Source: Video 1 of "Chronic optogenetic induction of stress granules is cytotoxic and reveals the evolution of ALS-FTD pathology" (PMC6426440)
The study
The authors build light-controlled proteins to test whether clustering a chosen protein with blue light can trigger assembly of stress granules (RNA-protein granules without a membrane) in living human cells without chemical or heat stress. The light-sensitive part is CRY2 PHR, a plant cryptochrome domain that self-associates under blue light.

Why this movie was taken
It is the control for a matching movie of cells carrying CRY2 PHR fused to part of the stress granule protein G3BP1. Here, U2OS cells stably express Opto-Control: CRY2 PHR with a red fluorescent protein (mCherry) and no G3BP1. Red shows where this protein is. The cells receive one 5-ms pulse of 488 nm light (about 2.5 MW/cm2) in a defined region, which is not outlined in the two frames supplied. According to the methods, red images (561 nm, spinning disk confocal, 63x objective, 37°C) were then taken every 1 s. Single panel; the printed clock runs from 0 to about 5 min 1 s. Scale bar 10 µm.

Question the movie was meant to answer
Does the distribution of the red protein change after the blue-light pulse, and if so, where, when and for how long?

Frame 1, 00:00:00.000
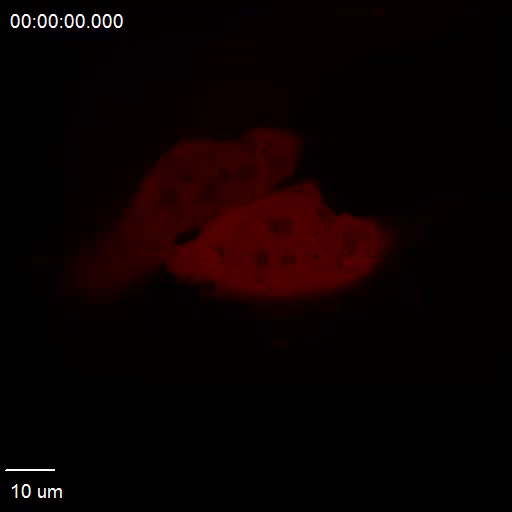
These two neighbouring U2OS cells carry Opto-Control, a CRY2 PHR-mCherry fusion without G3BP1. In the dark, CRY2 PHR is mostly monomeric or in small assemblies. From other work, blue light excites its flavin cofactor (FAD), the protein self-associates within seconds, and it reverts over minutes in the dark. In stressed cells, stalled translation releases mRNA that G3BP1 binds and crosslinks into stress granules. The control asks what the light-sensitive domain does on its own after a brief local pulse: whether it stays dispersed or clusters, and whether any clusters last. mCherry reports only the fusion protein, so any cluster would not by itself show a stress granule.

At clock zero the fusion is dispersed through both cells, with no distinct bright puncta, as expected of a mainly soluble protein. The lower cell contains more of it, probably through higher expression, though cell thickness or focus could contribute. The protein seems to fill nucleus and cytoplasm about equally, since no nuclear border stands out. It is depleted from a few patches several micrometres or less across, the larger ones probably nucleoli and the small peripheral ones probably vesicles or other organelles. The frame does not show whether the pulse has already been delivered; either way, no clustering is visible yet.

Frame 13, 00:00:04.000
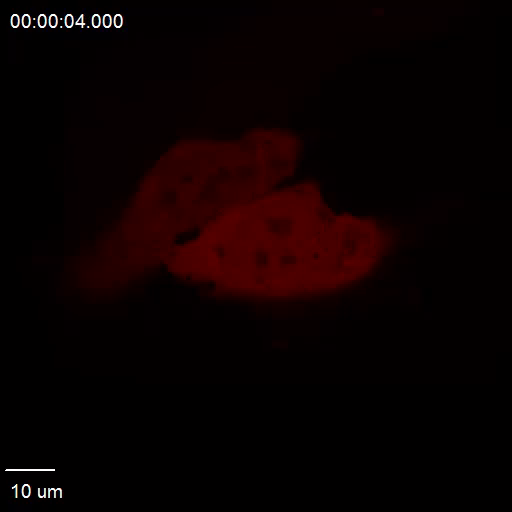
Opto-Control stays dispersed in both cells through these first four seconds. No puncta appear, no region gains or loses protein relative to the rest of its cell, and the cell with more fusion protein, where clustering would be most favoured, looks as smooth as its neighbour. The patches that exclude the protein keep their places and shapes, which fits nucleoli and organelles that barely move on this timescale.

This does not yet show that the domain fails to cluster. The pulse may not have been delivered, or CRY2 PHR may have begun to form oligomers too small to resolve, which would leave the mCherry signal looking even. A soluble fusion of roughly 80 kDa probably diffuses several micrometres within seconds, so molecules activated in a small region could also mix with dark-state ones before growing into visible clusters.

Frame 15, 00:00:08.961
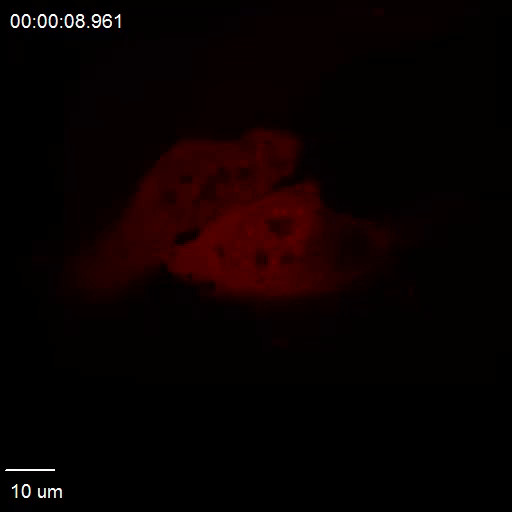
The blue-light pulse has almost certainly just reached the lower cell: the clock jumps from 4 to 9 s, a pause that fits its delivery, so the first four seconds were the pre-pulse state. One end of that cell, about 12 µm across, keeps only about a quarter of its displayed mCherry signal, while its faint outline remains and its neighbour has no such loss. That fits bleaching by the intense local pulse better than the protein or the cell moving away, since no matching accumulation appears elsewhere. The signal grades off at the border as unbleached protein mixes in.

Opto-Control has meanwhile formed distinct puncta around the probable nucleoli of both cells, weaker in the neighbour. CRY2 PHR is probably self-associating wherever stray blue light reached it; the neighbour cannot have received an ~80 kDa fusion from the pulsed cell. The larger nucleoli also exclude the fusion more strongly than before, again in both cells, while the neighbour's edge is no sharper, so a focus change is unlikely. Oligomers too large to enter the dense nucleolus, or protein drawn into clusters beside it, would explain this.

Most protein stays dispersed, and without G3BP1 nothing here identifies the puncta as stress granules.

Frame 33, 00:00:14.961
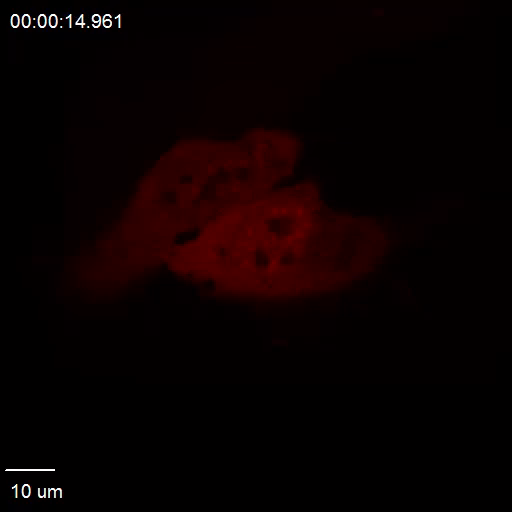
Opto-Control is refilling the bleached end of the lower cell, so much of the fusion is still mobile. Over these six seconds the signal there rises from about a quarter to nearly half of its pre-pulse level, and the cytoplasm beside the brighter region dims. That fits exchange of bleached and unbleached molecules, and supports bleaching rather than retraction. A fairly sharp edge persists next to the largest probable nucleolus. It probably marks the nuclear envelope, which an ~80 kDa fusion would cross more slowly than it diffuses through cytoplasm, and the protein just inside it keeps its brightness.

The lower cell's puncta gain contrast, notably a row beside that nucleolus and others between the smaller ones. They hardly move, as expected if they are nuclear and hemmed in by chromatin, so CRY2 PHR clusters are probably still gaining protein. They are densest toward the bleached end, consistent with more light there. The neighbour's puncta stay in place beside its nucleoli, and the nucleoli of both cells remain more strongly depleted than before the pulse. Most fusion protein is still dispersed.

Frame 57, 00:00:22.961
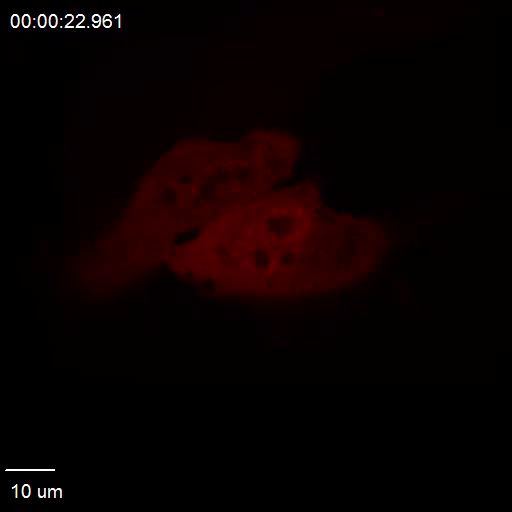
Opto-Control clusters have reached full contrast in the lower cell and are still strengthening slightly in the neighbour, where several small puncta hold their places between and beside the probable nucleoli. Weaker stray light and a lower fusion concentration would both slow CRY2 PHR self-association, which could explain the neighbour's later gain; in other work cluster assembly depends on CRY2 concentration (PMC5482817).

In the lower cell, the puncta beside the largest nucleolus persist in nearly the same places, with little clear growth. The bleached end keeps refilling, but more gradually, while the rest of the cytoplasm dims, even at the far end, so the unclustered protein is still exchanging through the whole cell. The step beside the nucleolus softens but remains, consistent with slower exchange across a nuclear envelope.

In both cells the puncta lie mainly among the probable nucleoli, while the outer cytoplasm stays smooth. If those regions are nuclei, this location argues against stress granules, which form in cytoplasm.

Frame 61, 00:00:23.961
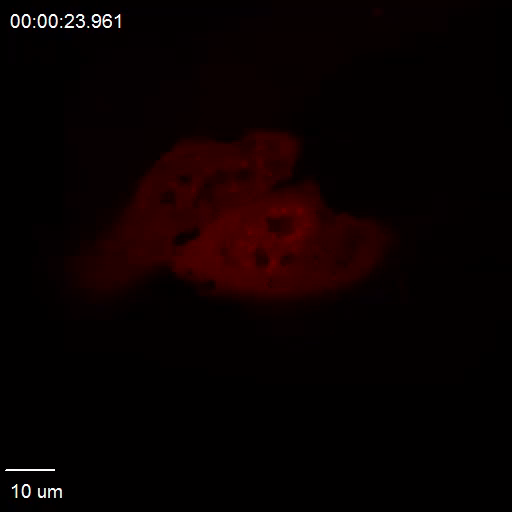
Opto-Control shows no clear redistribution over this one second. In the lower cell, the row of puncta beside the largest probable nucleolus and the punctum between the two smaller ones stay in place without clear growth. Diffusing protein would blur out of a spot this small well within a second, so these are probably real CRY2 PHR assemblies that are held in place or too large to drift far. Most of the fusion remains dispersed around them, and the bleached end is still only a little over half as bright as before the pulse.

In the neighbour, the strongest puncta beside its probable nucleoli also keep their places and contrast, although fainter ones in the row blur and specks appear elsewhere. Small clusters moving through the focal plane could do this, but so could noise and compression at this low signal. The persistence of the stronger ones supports real, weaker clustering in this cell as well.

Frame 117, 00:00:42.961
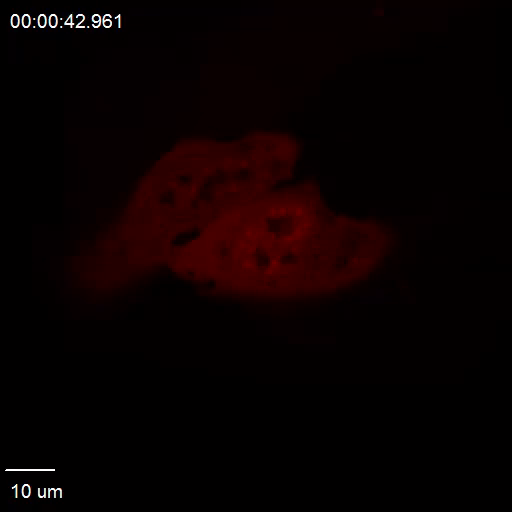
Opto-Control clustering has reached a plateau in the lower cell. Over these 19 seconds the row of puncta beside the largest probable nucleolus, and those between the smaller ones, stay in nearly the same places without clear growth, fusion or spread into the outer cytoplasm. Formation and loss of CRY2 PHR contacts are probably close to balance. The activated flavin state of isolated CRY2 decays with a half-life of three to four minutes in the dark (PMC4924484), so persistence about half a minute after the pulse is expected and does not yet show that the clusters are stable.

Most of the fusion remains dispersed. The bleached end has regained only about 60% of its pre-pulse signal and is clearly dimmer than the far end of the same cell, which keeps losing brightness. The fast phase of exchange is over, but the two ends have not equalised.

In the neighbour, several puncta beside the probable nucleoli keep their places and contrast throughout, which supports real clustering there too.

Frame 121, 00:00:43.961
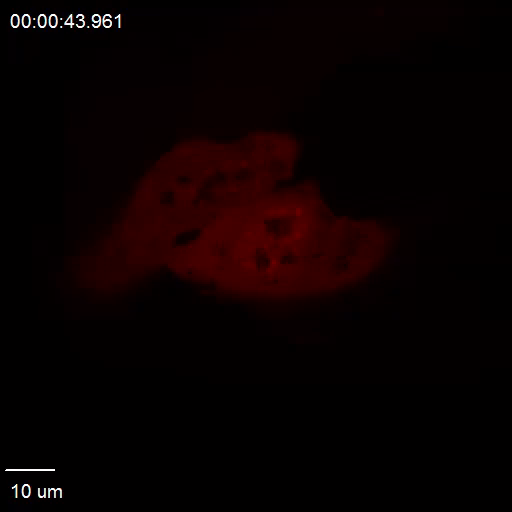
Opto-Control shows no convincing redistribution over this second. In the lower cell, the punctum at the end of the row beside the largest probable nucleolus and the one between the two smaller nucleoli hold their places. So do the main puncta beside the neighbour's nucleoli, although some are weaker. These are the best-supported CRY2 PHR clusters.

The other puncta in the row blur into a faint band and weaker specks fade, but fine texture softens across both cells at once, so compression is more likely than dissolution within a second. A slow loss of contacts accumulated over the previous seconds could still contribute. The nucleoli remain more strongly depleted than before the pulse, which also fits CRY2 PHR that is still mostly assembled. The plateau therefore stands, with most fusion protein still dispersed; only lasting loss of the strongest puncta would show that the clusters are coming apart.

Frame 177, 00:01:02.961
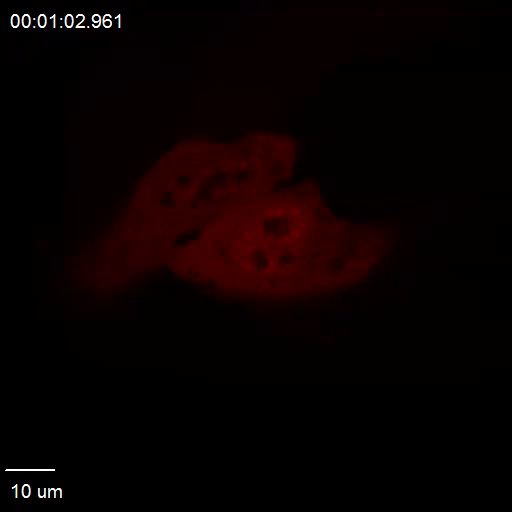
Opto-Control clusters persist in both cells, but the strongest may be starting to weaken. In the lower cell, the row beside the largest probable nucleolus is distinct again and holds its place throughout these 19 seconds. Its end punctum gradually loses contrast, as does the one between the two smaller nucleoli, while the clusters as a whole keep theirs. Probably some CRY2 PHR contacts are being lost as the activated state decays, releasing protein into the dispersed pool. mCherry bleaching would dim a cluster and its surroundings together, so it would not explain a loss of contrast, but the change is still small.

The puncta neither fuse nor enlarge, and they stay within a rounded zone around the nucleoli, strengthening the case that they are nuclear. The outer cytoplasm, where stress granules would form, remains smooth. The bleached end stays near 60% of its pre-pulse signal without obvious further refilling, while the far end still dims. The neighbour keeps several small puncta around its nucleoli.

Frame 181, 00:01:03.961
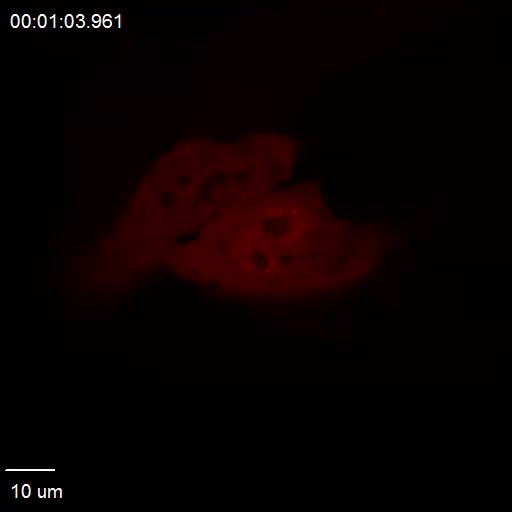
Opto-Control shows no clear redistribution over this second, and its best-supported clusters in the lower cell survive. The end punctum of the row beside the largest probable nucleolus and the one between the two smaller nucleoli stay in place with the contrast they had a moment before. The weakening of these two over the previous seconds is therefore small and has not continued abruptly.

The weaker granules blend into a smoother glow. In the neighbour, the puncta beside the nucleoli soften, but patches of enrichment remain in the same places. Because fine texture softens across both cells together, compression is likelier than sudden disassembly. About a minute into the recording, small, probably nuclear clusters persist in both cells among mostly dispersed protein, with none resolved in the outer cytoplasm.

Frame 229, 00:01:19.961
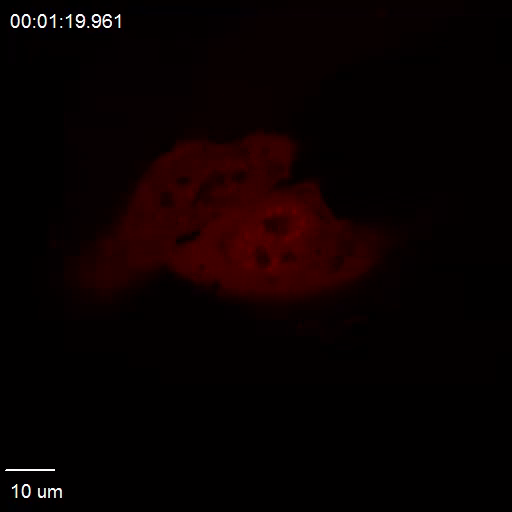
Opto-Control clusters persist in both cells, with little change in overall contrast. In the lower cell, the row beside the largest probable nucleolus stays in place and resolves into separate small beads that curve partway around it. The punctum between the two smaller nucleoli holds its contrast for roughly the first ten seconds, then weakens slightly but remains visible. An uneven, slow loss of CRY2 PHR contacts as the activated state decays is plausible, though a change this small cannot establish it.

The beads neither merge nor enlarge despite lying close together, so they are probably small assemblies held apart by chromatin, if they are nuclear. The outer cytoplasm remains free of resolved clusters, and most fusion stays dispersed. In the neighbour, small puncta are again visible around the probable nucleoli, close to where they formed, so clustering there does not depend on a single spot.

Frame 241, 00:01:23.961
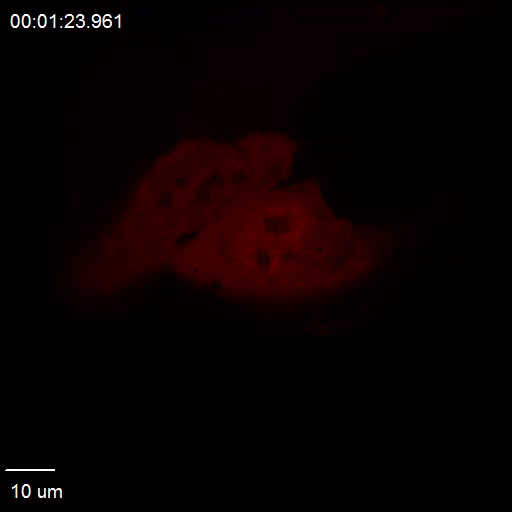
Opto-Control clusters hold for about three seconds and then lose contrast together, within one second, in both cells. The beads curving around the lower cell's largest probable nucleolus blend into a smoother partial rim, and the neighbour's puncta sink close to the unevenness it had before the pulse. The change comes on a strict 20-s rhythm that reflects video compression, so CRY2 PHR clusters did not dissolve in that second.

Some of the loss is probably real, though. Compression can carry old detail forward until it is refreshed, and the refresh at 24 s did not weaken the lower cell's clusters, so refreshing alone need not erase them. A slow loss of contacts as the activated state decays, revealed all at once, would fit. What survives is more trustworthy: enrichment along the rim and a bright spot between the two smaller nucleoli. The nucleoli are still depleted, most fusion stays dispersed, and the outer cytoplasm shows no resolved clusters.

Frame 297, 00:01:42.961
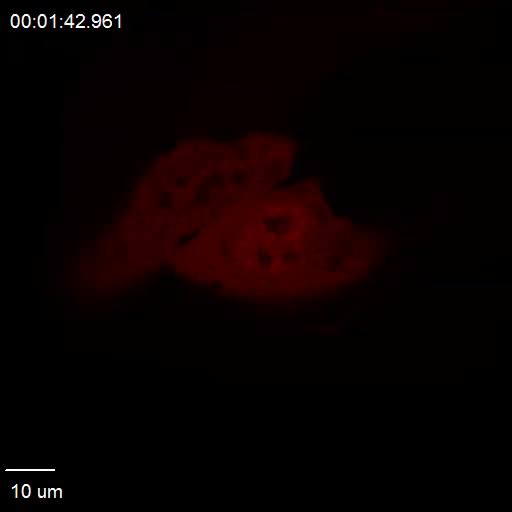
Opto-Control remains mostly dispersed, and its small, probably nuclear clusters neither grow nor spread. In the lower cell, enrichment alongside the largest probable nucleolus and the bright spot between the two smaller ones hold their places and their contrast throughout these 19 seconds. They are weaker than in the first minute and do not recover, as expected if CRY2 PHR contacts have been lost while the activated state decays.

The rounded zone containing the nucleoli stays about 10% brighter than the cytoplasm at the unbleached end; before the pulse the two were about equal. If it is the nucleus, the bleached molecules have mixed through the cytoplasm, while slower passage across the nuclear envelope has preserved more unbleached mCherry inside. That would explain the difference without any new nuclear recruitment by CRY2 PHR.

The neighbour shows only weak, patchy enrichment, and no clusters resolve in the outer cytoplasm of either cell. The two cells are also moving slightly: the narrow gap between them shrinks to about half its area, probably as their edges spread.

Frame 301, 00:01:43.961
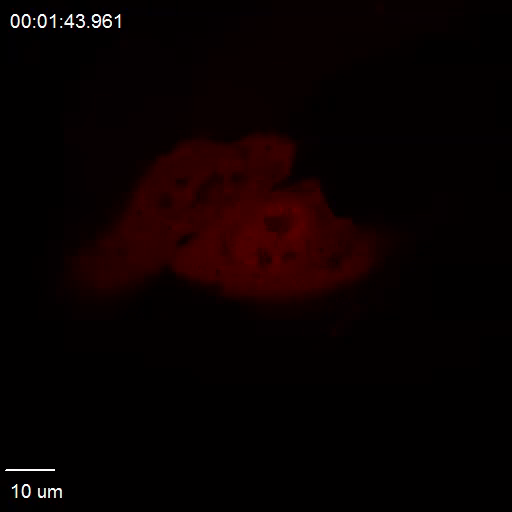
Opto-Control clusters in the lower cell show another small step down in contrast as fine texture softens in both cells, on the same 20-s compression rhythm as before. The second itself is not when clusters dissolved. Still, the enrichment seen after this refresh is weaker than after the last one, while the cell's edges are no more blurred, so CRY2 PHR contacts are probably being lost slowly.

The fusion remains enriched along part of the rim of the largest probable nucleolus, and a fainter spot persists between the two smaller ones. Some CRY2 PHR assemblies therefore probably last more than a minute and a half after the pulse, but they are weak. The nucleoli exclude the fusion a little less strongly than in the first minute, as they would if oligomers were shrinking enough to re-enter.

The rounded zone around the nucleoli stays brighter than the adjoining cytoplasm, consistent with a nuclear pool that exchanges slowly. The neighbour has only weak patches, and the outer cytoplasm of both cells remains smooth.

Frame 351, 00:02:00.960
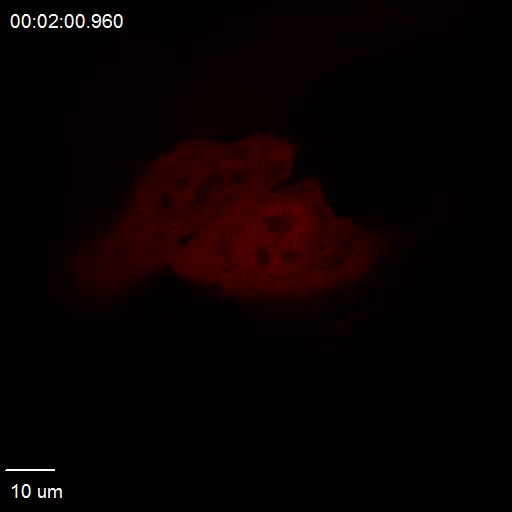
Opto-Control remains mostly dispersed, and its weakened nuclear clusters hold steady about two minutes into the recording. In the lower cell, the fusion stays enriched along part of the largest probable nucleolus, with fine beads in much the same places, and a faint spot remains between the two smaller nucleoli. CRY2 PHR contacts are probably still being lost, but too slowly to see in 17 seconds.

A few tiny protein-excluding spots in the outer cytoplasm shift or disappear, while the large nucleolar gaps keep their places. The small ones are therefore probably vesicles moving through the focal plane, though compression can also hide them.

A speck below the nucleoli brightens and fades within seconds, and another, 1–2 µm away, is visible by the end. A small mobile assembly or fusion protein in a vesicle could look like this, but nothing grows there or gathers neighbours. The neighbour shows no convincing puncta. The gap between the cells continues to close. Without G3BP1, nothing resembling sustained stress granule assembly appears in either cell.

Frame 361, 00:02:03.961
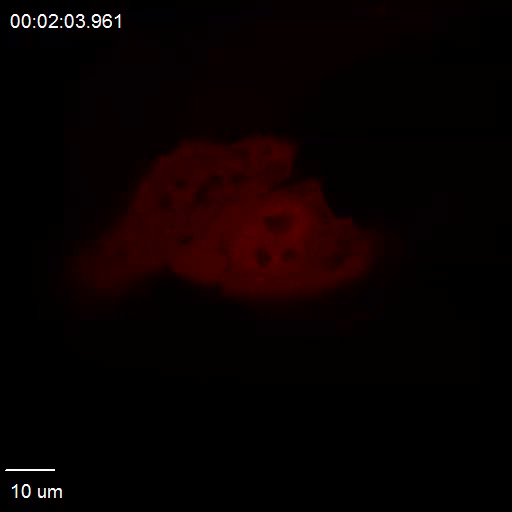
Opto-Control shows no redistribution I can attribute to the cells over these three seconds. The lower cell is essentially unchanged for the first two. The beads beside its largest probable nucleolus then blend into a smooth partial rim, exactly when the 20-s compression refresh is due, so CRY2 PHR clusters did not dissolve in that second.

Enrichment along that rim survives, as do the spot between the two smaller nucleoli and the brighter zone around them. Contrast is only slightly below that at the last refresh, so any loss of contacts is now slow. The speck below the nucleoli also survives the refresh, which makes it more likely to be a real small structure, either a small CRY2 PHR assembly or fusion protein in a vesicle.

Some small organelle-like gaps blur or vanish at the refresh, so such gaps are a poor guide to vesicle movement. The neighbour shows no convincing clusters, the outer cytoplasm is otherwise smooth, and most fusion protein remains dispersed. The gap between the cells has almost closed.

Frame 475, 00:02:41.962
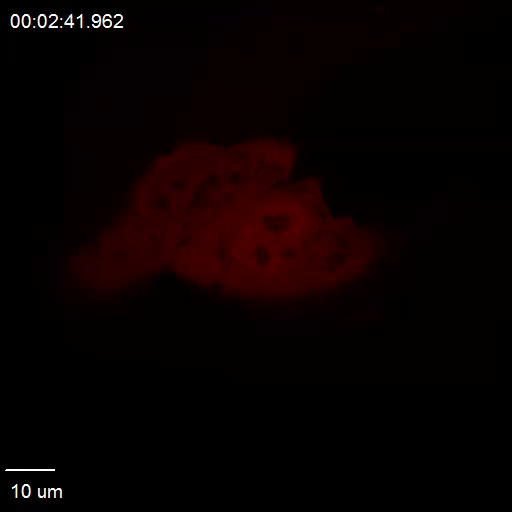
Opto-Control is now almost evenly dispersed, and its clusters in the lower cell are close to disappearing. Over these 38 seconds, faint granules remain around its probable nucleoli until the compression refresh at about 2 min 24 s. Afterwards only weak, patchy enrichment remains, along part of the largest nucleolus and between the two smaller ones, for the next 18 seconds. A real loss of CRY2 PHR contacts is likely, since the activated state should be reverting and both cells dim by only one or two percent, too little to hide the clusters.

The nucleoli are regaining some signal relative to their surroundings, in both cells, as dispersing oligomers would allow. The zone around them stays about 10% brighter than the cytoplasm at the unbleached end, so the probable nuclear pool is exchanging very slowly. The streaks crossing the largest nucleolus are probably compression, not protein entering it.

No sustained puncta form in the outer cytoplasm or the neighbour, and the speck below the nucleoli is no longer distinct. The gap between the two cells has closed, probably through spreading of their edges.

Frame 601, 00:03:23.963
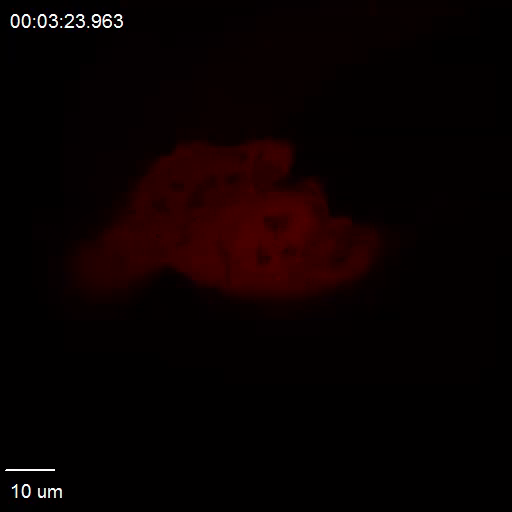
Opto-Control is dispersed through both cells by the end of this interval, and I can no longer identify a lasting cluster. In the lower cell, weak patchy enrichment along the largest probable nucleolus lingers through the compression refresh near 3 min 4 s and disappears at the one now, when contrast around the nucleoli falls to almost its pre-pulse level. One refresh alone cannot time this loss, but it completes a steady decline seen over several.

Disassembly is the best explanation. The activated flavin state of isolated CRY2 has a half-life of three to four minutes in the dark (PMC4924484), so about three minutes after the pulse much of the CRY2 PHR has probably reverted, and contacts break faster than they form. Small oligomers could still go unseen.

Below the nucleoli, a speck visible from about 2 min 56 s is gone at the 3 min 4 s refresh, and another has appeared about 2 µm away by the end. The zone around the nucleoli stays brighter, as slow nuclear exchange would predict. The outer cytoplasm forms no field of granules and the neighbour no lasting puncta, so without G3BP1 this domain sustains no visible stress-granule-like assembly here.

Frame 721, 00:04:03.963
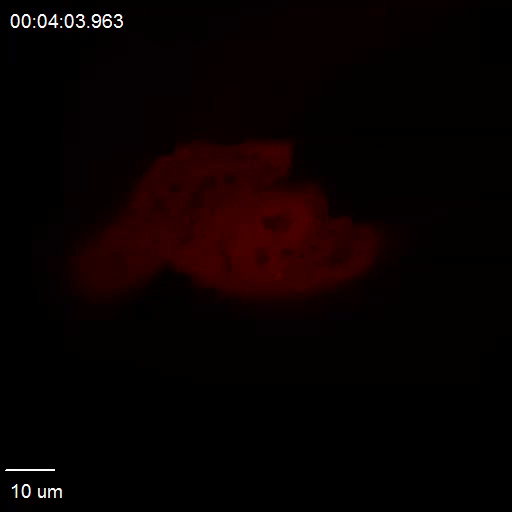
Opto-Control stays dispersed over these 40 seconds, about four minutes after the pulse, and no nuclear cluster re-forms. The beads once seen along the largest probable nucleolus remain absent across two more compression refreshes, and contrast around the nucleoli stays near its pre-pulse level. The lower cell's nucleoli now exclude the fusion about as strongly as they did before the pulse. Both changes are what reversion of CRY2 PHR to its dark state would predict, since released molecules rejoin the soluble pool. Overall signal barely falls, so bleaching does not explain the absence, although small oligomers could still go unseen.

The speck below the nucleoli stays in nearly the same place throughout, dims at the refresh near 3 min 44 s, and is brighter again from about 3 min 54 s, surviving the latest refresh. It is probably a real small structure, perhaps a residual assembly or fusion protein in a vesicle, but it does not grow.

The zone around the nucleoli remains slightly brighter. The bleached end has crept up to about two thirds of its pre-pulse signal, so exchange is slow or part of its pool is not replaced. The neighbour and outer cytoplasm form no lasting field of puncta.

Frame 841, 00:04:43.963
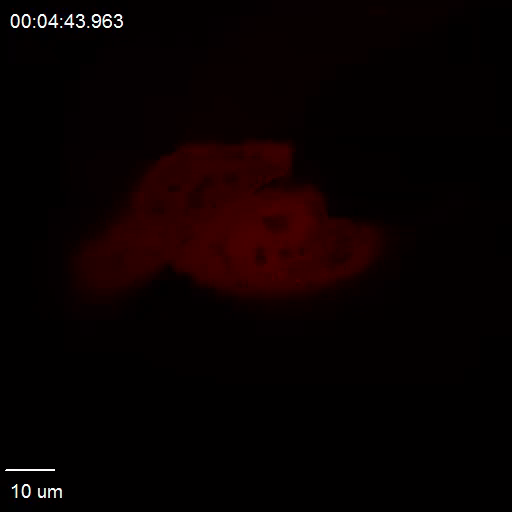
Opto-Control remains dispersed in both cells nearly five minutes into the recording, with no return of the beads around the largest probable nucleolus. This is expected if most CRY2 PHR has reverted to its dark state and its molecules have rejoined the soluble pool.

The speck below the nucleoli stays in nearly the same place for most of these 40 seconds and survives the compression refresh near 4 min 24 s, so it is probably a real small structure. It could be a residual CRY2 PHR assembly or fusion protein in a slow-moving vesicle. It fades into a faint patch at the refresh now due, while a small speck appears about 3 µm away, nearer the cell margin; I cannot tell whether it moved or a second structure came into focus. It neither grows nor gathers lasting neighbours, unlike assembling stress granules.

The cleft between the two cells becomes clearer, probably through slight movement of their edges or a focus change. The nucleoli still exclude the fusion.

